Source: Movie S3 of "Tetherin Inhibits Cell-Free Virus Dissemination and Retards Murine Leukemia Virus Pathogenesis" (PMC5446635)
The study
The authors ask how tetherin, an antiviral protein known to hold budding enveloped virions at the cell surface, affects virus spread in cell monolayers and in mice. They use live imaging of GFP-expressing viruses in culture.

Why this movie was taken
It follows Moloney murine leukemia virus carrying GFP (MLV-GFP, replication-competent) in NIH 3T3 mouse fibroblast monolayers infected at low multiplicity. Green marks infected cells expressing viral GFP; uninfected cells are not labelled. Each field was centred on a single GFP-positive cell, found about 12 h after infection. Four panels: upper left, unmodified cells in liquid medium; upper right, cells under an agar overlay, used to block virion diffusion through the medium; lower left, cells stably expressing mouse tetherin; lower right, cells stably expressing human tetherin. Widefield fluorescence, stated as one image every 15 min for 3 days; the file has 138 frames, so the interval between frames is uncertain. No clock or scale bar.

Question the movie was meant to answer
How does infection spread from one initially infected cell over time, and does the pattern differ among the four conditions?

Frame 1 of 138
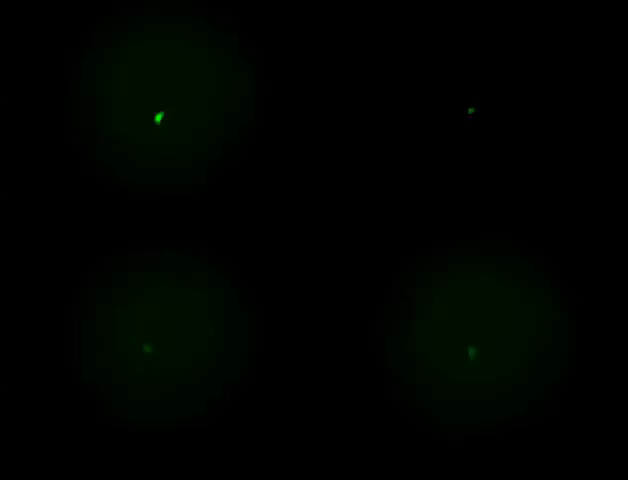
Each panel starts with a single fibroblast making MLV proteins within a monolayer of unlabelled, uninfected NIH 3T3 cells. From other work, MLV enters through the cationic amino acid transporter mCAT-1, reverse transcribes its RNA, and must wait for the host cell to divide before its DNA can reach the chromosomes and integrate. The provirus then drives viral proteins and GFP, and Gag assembles at the plasma membrane and buds without killing the cell. New virions can diffuse through the medium or pass to neighbours at cell contacts, while division hands the provirus to both daughters. A new GFP-positive cell could therefore be a new infection or a daughter.

The experiment separates these routes. Agar blocks diffusion through the medium; tetherin, anchored in both cell and virion membranes, should hold budded particles at the surface, leaving contact transfer possible.

At this point, about 12 h after infection, spread is not yet visible: each field has one compact GFP source, brightest in the unmodified cell in liquid medium and dim in both tetherin lines. That probably reflects differences in provirus expression or time since integration, since tetherin acts after budding. The broad discs in three panels are background fluorescence or uneven illumination, not infected cells.

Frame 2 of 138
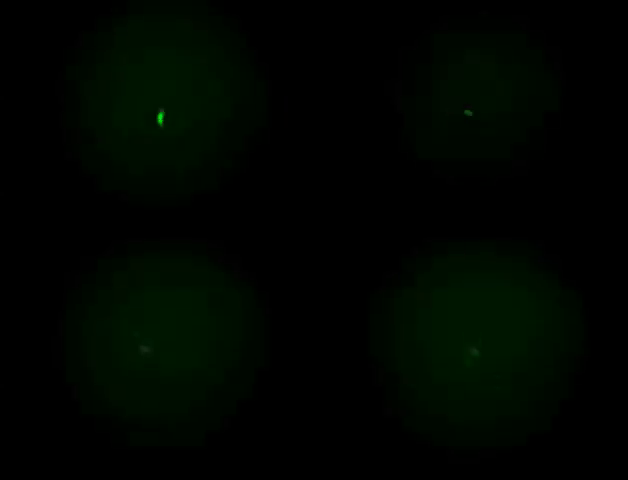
Infection has not visibly spread: each monolayer still has a single GFP-positive source at nearly the same place, with no new positive neighbour and no clear split into two daughters. That fits the biology, because one frame (15 minutes as stated, perhaps nearer 30 if 138 frames span three days) is far too short for a newly infected fibroblast to reverse transcribe the viral RNA, divide, integrate the provirus and make detectable GFP. Virions may already be budding and reaching neighbours, but unlabelled cells in those early steps would stay dark.

The brightest cell, in liquid medium, looks slightly longer and differently angled, probably ordinary fibroblast shape change. The cell under agar also shifts its outline a little, at the limit of resolution. A faint disc now surrounds it as well, which supports reading the discs as background rather than infection. Differences between agar, tetherin and control cannot yet be judged.

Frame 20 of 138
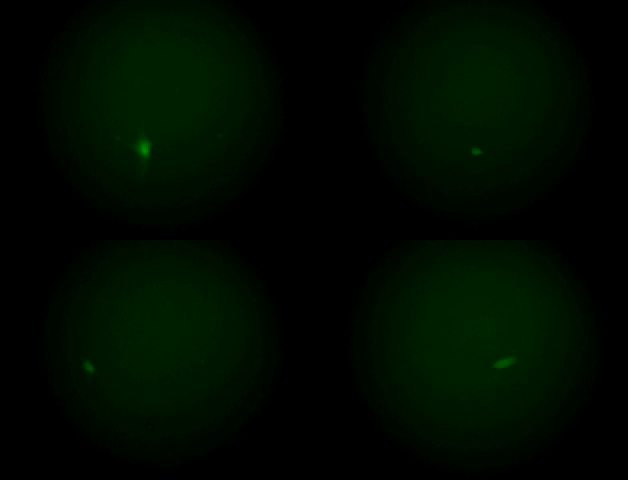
Infection is still confined to the founder fibroblasts, which are crawling while the provirus keeps making GFP. The mouse-tetherin cell travels well away from its starting point, the human-tetherin cell migrates and ends as a longer spindle, and the cells in liquid medium and under agar move out and then part of the way back. Shared stage drift could contribute to those matching paths, but in liquid medium a tiny speck stays nearly still from about frame 14 while the founder moves past it, so at least that later travel is real crawling. Agar and tetherin therefore need not stop an infected cell from carrying virus to new neighbours. Both tetherin cells are easier to see, probably because GFP has accumulated.

The first possible spread is in liquid medium, where the founder becomes compact, then gains dim extensions that change direction; these could be thin protrusions or adjacent cells just beginning to express GFP. The speck itself neither grows nor spreads, so debris is likelier than an early infection. No founder has clearly divided.

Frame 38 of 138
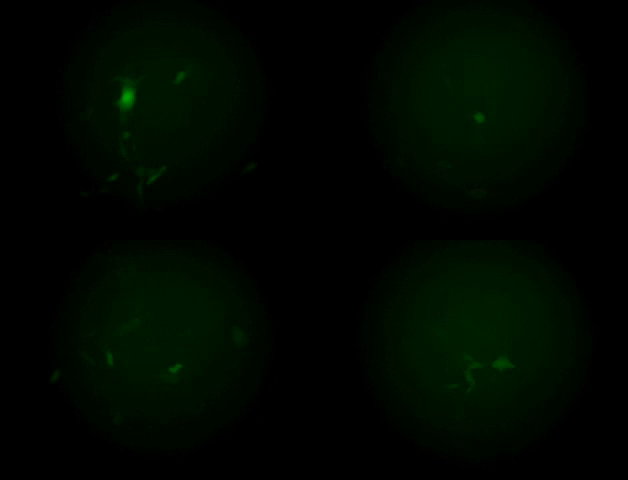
Infection has now visibly passed beyond the founders in the liquid-medium and both tetherin monolayers, as separate spindle-shaped fibroblasts appear dim and brighten, as expected when new proviruses begin making GFP. The first show at about frames 24-28. In liquid medium, several light up where the founder had crawled earlier and others arise well away from it. The nearer cells fit contact transfer or short-range spread; the distant ones fit free virions, though late-expressing cells from the inoculum remain possible.

In the mouse-tetherin line, the founder divides at frames 28-29: it rounds, splits, and one daughter crawls beyond the lit field. Other dim cells emerge across the field. Several lie along the founder's earlier track, so a migrating cell may have infected them by contact and left them behind; those far from it still suggest dispersal. With human tetherin, the founder has travelled less and new thin cells cluster beside it, suggesting contact transfer. Different founder migration alone could produce part of this contrast.

Under agar only the founder is clear, with a few very faint patches, mostly near ground it had crossed. That lag fits blocked diffusion, but one field cannot establish it.

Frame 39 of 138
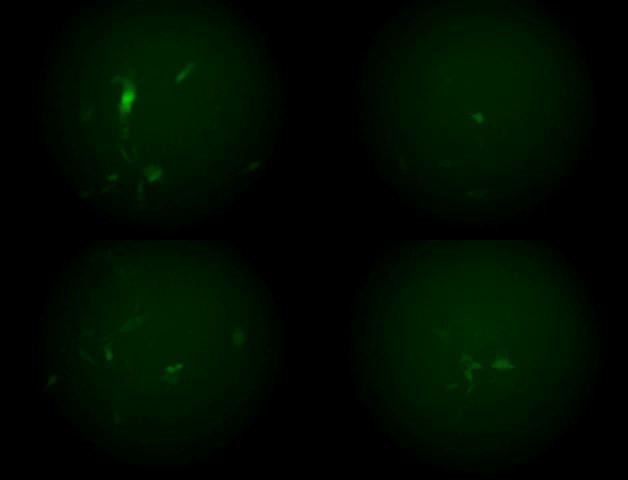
Infection gains little in this single interval, as expected for a virus whose cycle takes many hours. The infected fibroblasts mainly change shape. In liquid medium, the long spindle cell below the founder pulls in to a compact body beside a dimmer neighbour, while the separate cell above and to the side of the founder stretches into a spindle. Retraction and respreading are ordinary fibroblast motility, but the compacted cell could also be rounding for mitosis.

In the mouse-tetherin line, one bright central cell, a round ball shortly before, keeps two lobes that draw apart. That sequence makes a division likely, passing the provirus to both daughters. The human-tetherin cluster stays beside its founder.

Under agar, the founder changes from round to angular and the faint patches persist, joined by a thin spindle-shaped cell on the far side of the founder and another cell at the field's edge, both barely detectable. They are probably real, weakly expressing cells rather than part of the founder. Background rises in all four fields, so dim cells that look clearer here need not be new infections.

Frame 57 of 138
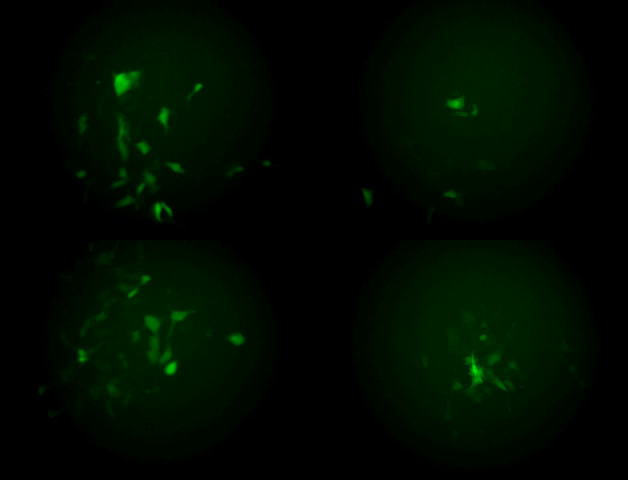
Infected fibroblasts now multiply the provirus by dividing while new infections continue to appear. In liquid medium, the isolated spindle above the founder's trail rounds into a compact two-lobed cell and separates into two GFP-positive cells; a cell at the far edge also becomes a pair, and two bright cells in the lower group round up and split within a few frames of each other. With mouse tetherin, a large cell rounds, brightens and yields two spread daughters. The brightening is probably GFP concentrated in a thicker cell, not a burst of expression.

Under agar, the founder also rounds and divides, leaving two slender daughters. The brighter cell now beside them is not a daughter: it appeared separately and crawled in. Other positives there have brightened and moved, so the agar field is sparse but not limited to one lineage.

Division cannot explain the many dim cells scattered across the mouse-tetherin field, which probably reflect new infections. With human tetherin, most positives crowd the founder, with only faint cells farther out, fitting mainly contact transfer plus division. The neighbours that lit up first are now much brighter than the founder itself, whose GFP has stayed level.

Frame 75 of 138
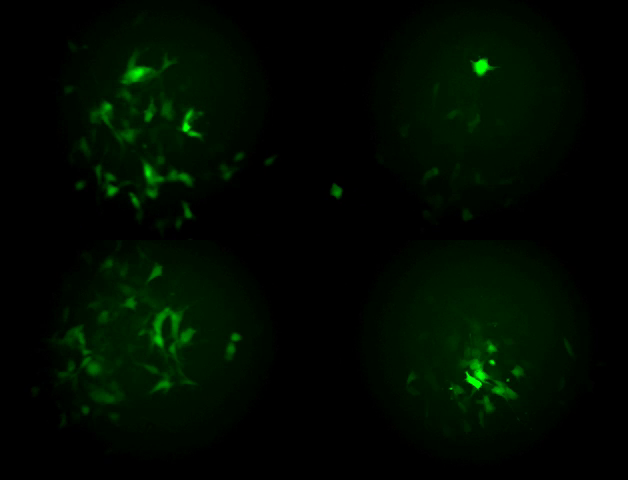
Infection is now filling in territory already seeded, as more fibroblasts switch on viral GFP and infected ones keep dividing. In liquid medium, new positives appear in the gap between the founder and the lower group. One of the isolated sister cells rounds into a ball and splits, only 26 frames after its own birth. That would be 6.5 h at 15 min per frame, too short for a fibroblast cycle, but about 13 h at half an hour, so the longer interval is far likelier. A bright pair of daughters from the lower group crawls out of view, so the visible count underestimates spread.

With mouse tetherin, the dim cells far from the founder become more distinct although background falls, fitting proviral expression building up. The isolated cell opposite them becomes two. With human tetherin, the central cluster becomes denser and brighter while distant positives remain few, strengthening the case for contact transfer plus division.

Under agar, the brightest cell leaves the founder's dim daughters, becoming compact and brighter without yet dividing; contraction could concentrate its GFP, and increased expression could add to it. A dim cell below them divides, and several faint cells emerge elsewhere, so agar slows or weakens spread here rather than abolishing it.

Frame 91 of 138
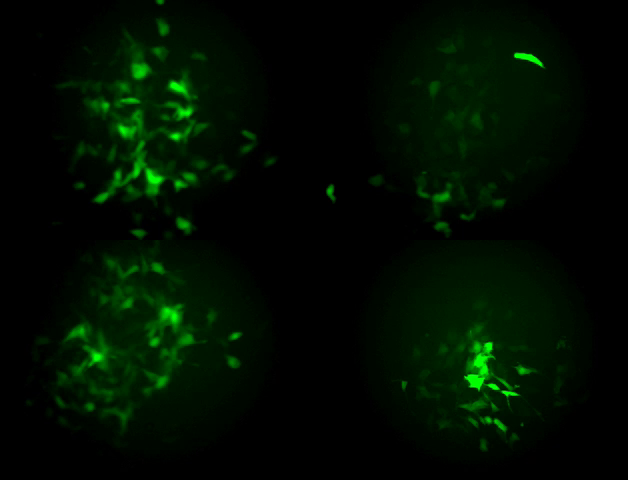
Infection is intensifying more than it is expanding, as newly infected fibroblasts build up GFP and positive cells multiply within seeded areas. In liquid medium, neighbours join into bright, overlapping strands between the founder region and the lower group, while a few positives appear beyond them. Contact transfer, short-range free virus and division could all contribute.

With mouse tetherin, two dense foci brighten among widely scattered positives, so local amplification and dispersed spread coexist. With human tetherin, the core brightens and spindle cells fan out from one side, with only dim positives on the flanks. That pattern still fits mainly contact transfer and division, with migration widening the cluster. One distant flank cell there rounds and breaks into specks, the first likely death of an infected cell.

Under agar, the brightest cell crawls away and elongates into a crescent without dividing, so its earlier compaction was probably contraction rather than approaching mitosis. It leaves no similarly bright neighbours, but dim cells strengthen elsewhere and a group near the field's edge becomes distinct. These are probably separately seeded, locally growing infections whose expression is catching up.

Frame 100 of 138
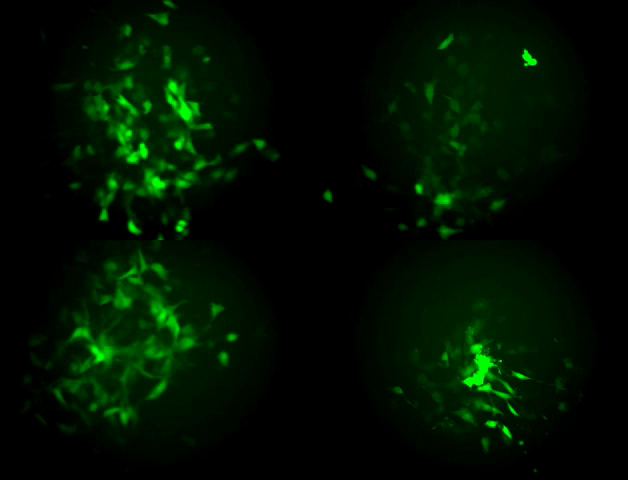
Infection keeps intensifying within seeded areas, but some infected fibroblasts now break up, and one of them is the liquid-medium founder itself. Still a compact bright cell at the top of its group, it turns patchy between frames 92 and 93 and then falls into dim pieces. That abrupt change fits blebbing death rather than division, about 46 h into imaging at half an hour per frame, after its neighbourhood had long been infected. A cell at the lower edge rounds and then becomes two bright lobes, a likely division.

With human tetherin, fine GFP-positive fragments surround the merging core and a cell on the lower flank becomes speckled, probably blebs and debris from dying cells; single virions would not look this large. MLV is usually non-cytopathic, so crowding, heavy expression or imaging stress could contribute.

Under agar, the bright crescent cell contracts into a ball, then becomes irregularly lobed: either mitosis or blebbing death, not yet distinguishable. Dim positives around it strengthen, and the group near the lower edge brightens, fitting delayed local growth.

With mouse tetherin, positives stay widely dispersed, extending long processes between the two dense foci. With human tetherin, flank cells become clearer but the core still dominates.

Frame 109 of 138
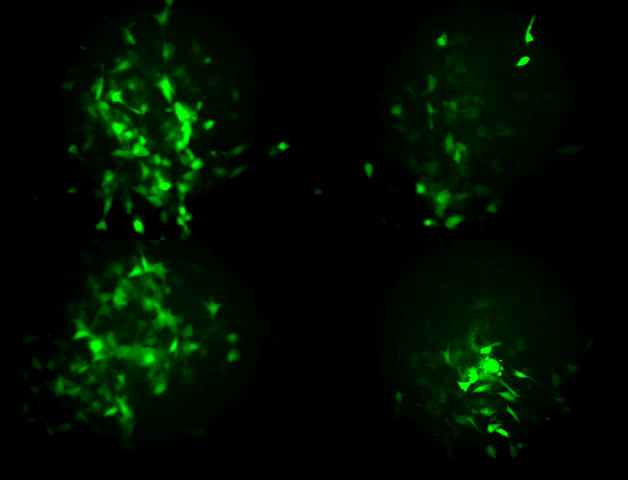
Infected fibroblasts keep passing on the provirus by division, and the doubtful cell under agar now looks like a mitosis rather than a death. From its lobed ball, it draws out into a long spindle with a rounded body at one end. That body then pulls away, leaving two intact, similarly bright cells, probably daughters respreading in opposite directions. No bright neighbours appear around them, so growth of this lineage still looks clonal. A spindle in the agar field's middle also rounds into a bright ball and is two cells a frame later, a clear division in the dimmer population. A third agar cell, higher up, rounds but has not visibly divided.

In liquid medium, the two-lobed cell at the lower edge resolves into separate bodies, supporting division. The founder's former neighbourhood thickens into bright, overlapping strands; one cell there begins shedding blebs and a nearby spindle breaks into small pieces, suggesting occasional death or tearing.

With mouse tetherin, long processes shorten and positive cells form a band joining the two dense foci. With human tetherin, the bright core rearranges and keeps its rounded fragments, but infection gains little territory, and the flanks stay dim.

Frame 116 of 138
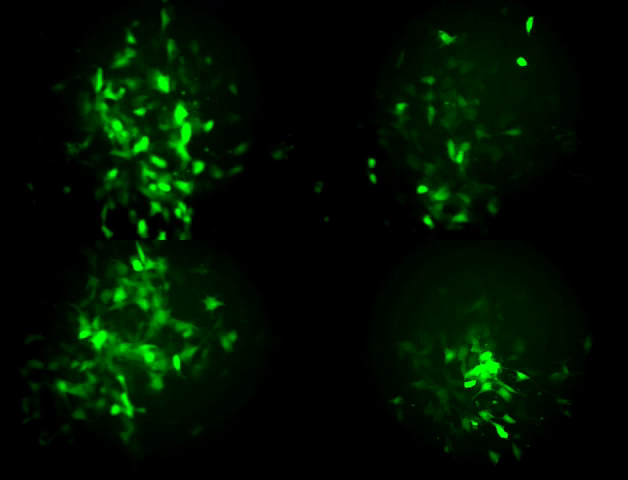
Infection is still building mainly through division and rising expression within seeded areas, and the agar field gives the clearest case. There, the isolated infected cell beyond the edge of the main group pinches into two lobes and separates into two GFP-positive cells, probably daughters inheriting the provirus. Of the two bright sister cells, one retracts its long process and the other rounds into a ball; so soon after mitosis, contraction is likelier than another division. A V-shaped pair in the central group brightens, consistent with delayed expression. A dim cell at the opposite edge rounds up, turns lobed and scatters into specks, so death occurs under agar too, where infection is sparse.

In liquid medium, a bright outlying cell blebs and then dims abruptly, leaving faint pieces with small specks. Slow loss of expression could not explain this; death with leakage of cytoplasmic GFP could. Another cell in the core sheds blebs, while many core cells become compact and more distinct, perhaps from crowding.

With mouse tetherin, two rounded neighbours respread into contact, while dispersed positives persist. With human tetherin, the core stays dense and many of its surrounding fragments disappear, supporting debris. Its flank cells become slightly more numerous but remain dim.

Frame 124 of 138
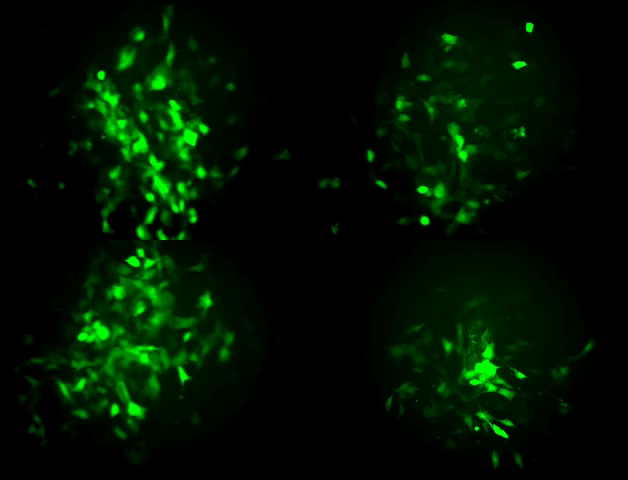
Infected fibroblasts keep dividing and rearranging, and death continues among them. Under agar, the ball-shaped sister cell spreads sideways while its partner contracts, so the rounding was indeed contraction. The newer daughters beyond the group move apart and elongate, and a faint outlying cell becomes a pair, probably another division. Meanwhile, a cell near the lower margin shatters into scattered specks and, a few frames later, a spindle beside the main group breaks up too. Since these deaths occur at low infection density, crowding by other infected cells cannot fully explain them.

With mouse tetherin, the two bright cells of one dense focus become a knot of about four rounded bodies, probably through division, although cells drawing together could contribute. A thin spindle in the other focus retracts into a ball.

In liquid medium, the core packs into denser strands with little outward gain. With human tetherin, a cell along the core's upper edge turns mottled and ragged, probably dying, while more flank cells become distinct spindles, some extending long processes. Infection is therefore slowly widening around the still-dominant core through delayed expression, contact transfer or migration.

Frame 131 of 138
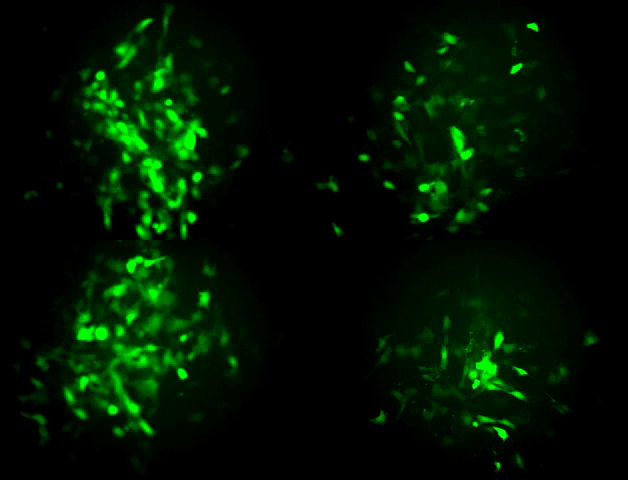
Infection is still amplifying within seeded areas, with little new ground gained, as infected fibroblasts round, respread and shift past one another. In liquid medium, a cell near the lower edge of the core rounds up bright, then becomes a cluster of small lobes. Mitosis and blebbing death remain possible, although more than two lobes makes simple division less certain.

With mouse tetherin, the four-bodied knot closes into a tight row with less distinct borders. Overlap in widefield could hide separate cells, so its count no longer firmly supports repeated division. A cell in the other focus extends a long process again, so its earlier retraction was reversible.

Under agar, the outlying pair respreads into irregular shapes, consistent with live daughters, and a rounded lower cell spreads out. Dim positives now sit beside the bright sisters, and one between them starts to break into specks. Infection may therefore be reaching cells around this lineage, although none approaches its brightness.

With human tetherin, the core loosens as a spindle cell separates along its upper edge, and flank cells grow clearer. Migration and delayed expression probably contribute to this slow widening. A lower cell becomes small, bright and irregular, through rounding or death.

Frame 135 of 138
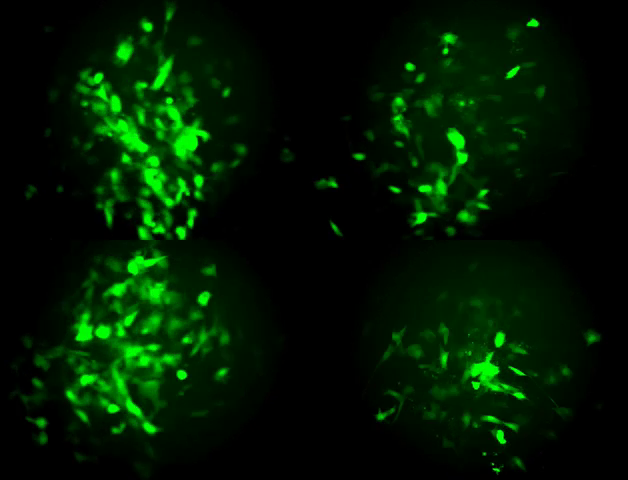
Infected fibroblasts remain busy with contraction, respreading and occasional death, but infection gains no clear new territory over these four frames, too short for a new infection to reach detectable GFP. The clearest event is with human tetherin: the small irregular cell at the lower margin breaks into scattered bright specks, so death is now likelier than simple rounding. A spindle above the core shortens into an oval without dividing, and the dense core still dominates.

In liquid medium, an upper spindle rounds into a ball, while the lobed cell near the lower edge stays clustered, neither separating into daughters nor dispersing.

Under agar, the dim cell between the bright sisters finishes breaking into specks, another death, while the dim positive beside the upper sister brightens. The lower sister carries a dim, lengthening extension, either its own tail or a weakly expressing neighbour lying against it.

With mouse tetherin, an edge cell bends, then realigns as a spindle farther inward. The two dense foci persist among widely dispersed positives, so this field still resembles liquid medium more than human tetherin.

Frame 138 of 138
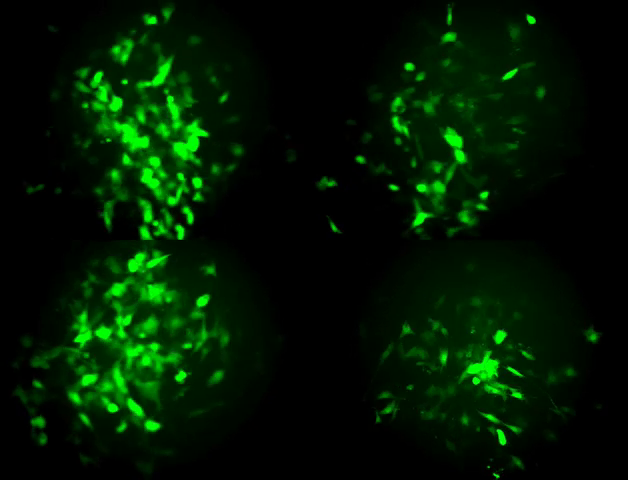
Infection ends the movie still amplifying locally, with no clear new territory. In liquid medium, the recently rounded upper cell widens into two lobes, making late mitosis likely, though its daughters have not visibly separated. Under agar, a small bright cell on one side of an upper infected cell merges with it, a process emerges on the opposite side, and a spindle then lies free there. The number of cells is unchanged, so the small cell probably crawled past rather than the upper cell dividing. With mouse tetherin, an isolated round cell becomes lobed, through blebbing or respreading, and a small bright neighbour splits into two bodies, through division or fragmentation. With human tetherin, the core persists and the dead cell's fragments thin out.

Overall, liquid medium and mouse tetherin both end with dense, widely dispersed infection, agar with sparser and later infection, and human tetherin with a bright core and dim flanks. Human tetherin may limit dispersal more than mouse tetherin here, while contact transfer and division sustain growth. Single fields, with founders that differ in brightness and in how far they crawled, cannot prove it.

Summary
MLV-infected fibroblasts can survive while budding new virions, so GFP-positive cells can increase through free virus, contact transfer or division. Times run from the start, about 12 h after infection, at about 30 min per frame: the paper's movies hold about half the stated number of images, and one lineage divides twice 26 frames apart, impossibly fast at 15 min. Each field began with one clear founder. New dim positives first appeared around frames 24-28 (12-14 h) in liquid medium and both tetherin lines, and around frames 32-34 under agar. By frame 39 (19 h) they were scattered in liquid medium and mouse tetherin, clustered in human tetherin and very faint under agar. The mouse-tetherin founder divided at frames 28-29, and divisions were common by frame 57 (28 h). By frame 91 (45 h), seeded areas were intensifying; the liquid-medium founder itself broke up at frames 92-93. At the end (about 68 h), infection was dense in liquid medium and mouse tetherin, sparser under agar, and brightest in a core with human tetherin.

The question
The movie answers partly. In liquid medium, near and distant positives appear early and fill in by frame 91, fitting free virus plus local spread and division. Agar delays and thins infection but does not confine it to one clone (frames 57, 91, 138). Human tetherin gives the most compact pattern: at frame 91, 59% of its signal lies within an eighth of the panel height of its centre, against 7-16% elsewhere, falling to 37% at the end. Mouse tetherin resembles liquid medium. The companion Movie S4 repeats the agar lag, but there both tetherin fields form compact foci, human tetherin covers more area than mouse, and no bright core with dim flanks appears. The mouse-human contrast here is therefore not reproducible. Founder crawling could contribute: the mouse-tetherin founder travelled about twice as far, and several early positives lie along its track. Dim positives may be late-expressing inoculum cells, and virions are not seen, so routes are inferred. MLV assembly is known to be directed to cell contacts (PMC2709449).

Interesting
A bright agar cell divides around frames 100-109, yet by frame 138 its lineage has only dim positives beside it, visible from frame 124. Strong GFP may not predict infectiousness: the provirus could be defective, or contacts few, or new infections simply still dim. Low confidence. Isolate such clones, sequence their proviruses and titrate released virus.

The human-tetherin core is built by the founder's early neighbours, which overtake it between frames 44 and 57 while its own GFP stays level, and stay far brighter than the flanks. Retained virions might deliver several proviruses per neighbour, but integration site and piled-up cells could also explain it, and Movie S4 lacks the pattern. Measure proviral copies per cell, co-culture two differently coloured viruses, and block new infection with a reverse transcriptase inhibitor to isolate division's share.

Some positive cells fragment: a human-tetherin flank cell by frame 88, the liquid-medium founder at 92-93, and agar cells from 112, although MLV usually spares its host. Death is likely in several; viral toxicity and imaging stress remain possible. Add caspase and membrane-integrity dyes, and compare with uninfected GFP-expressing cells and reduced illumination.

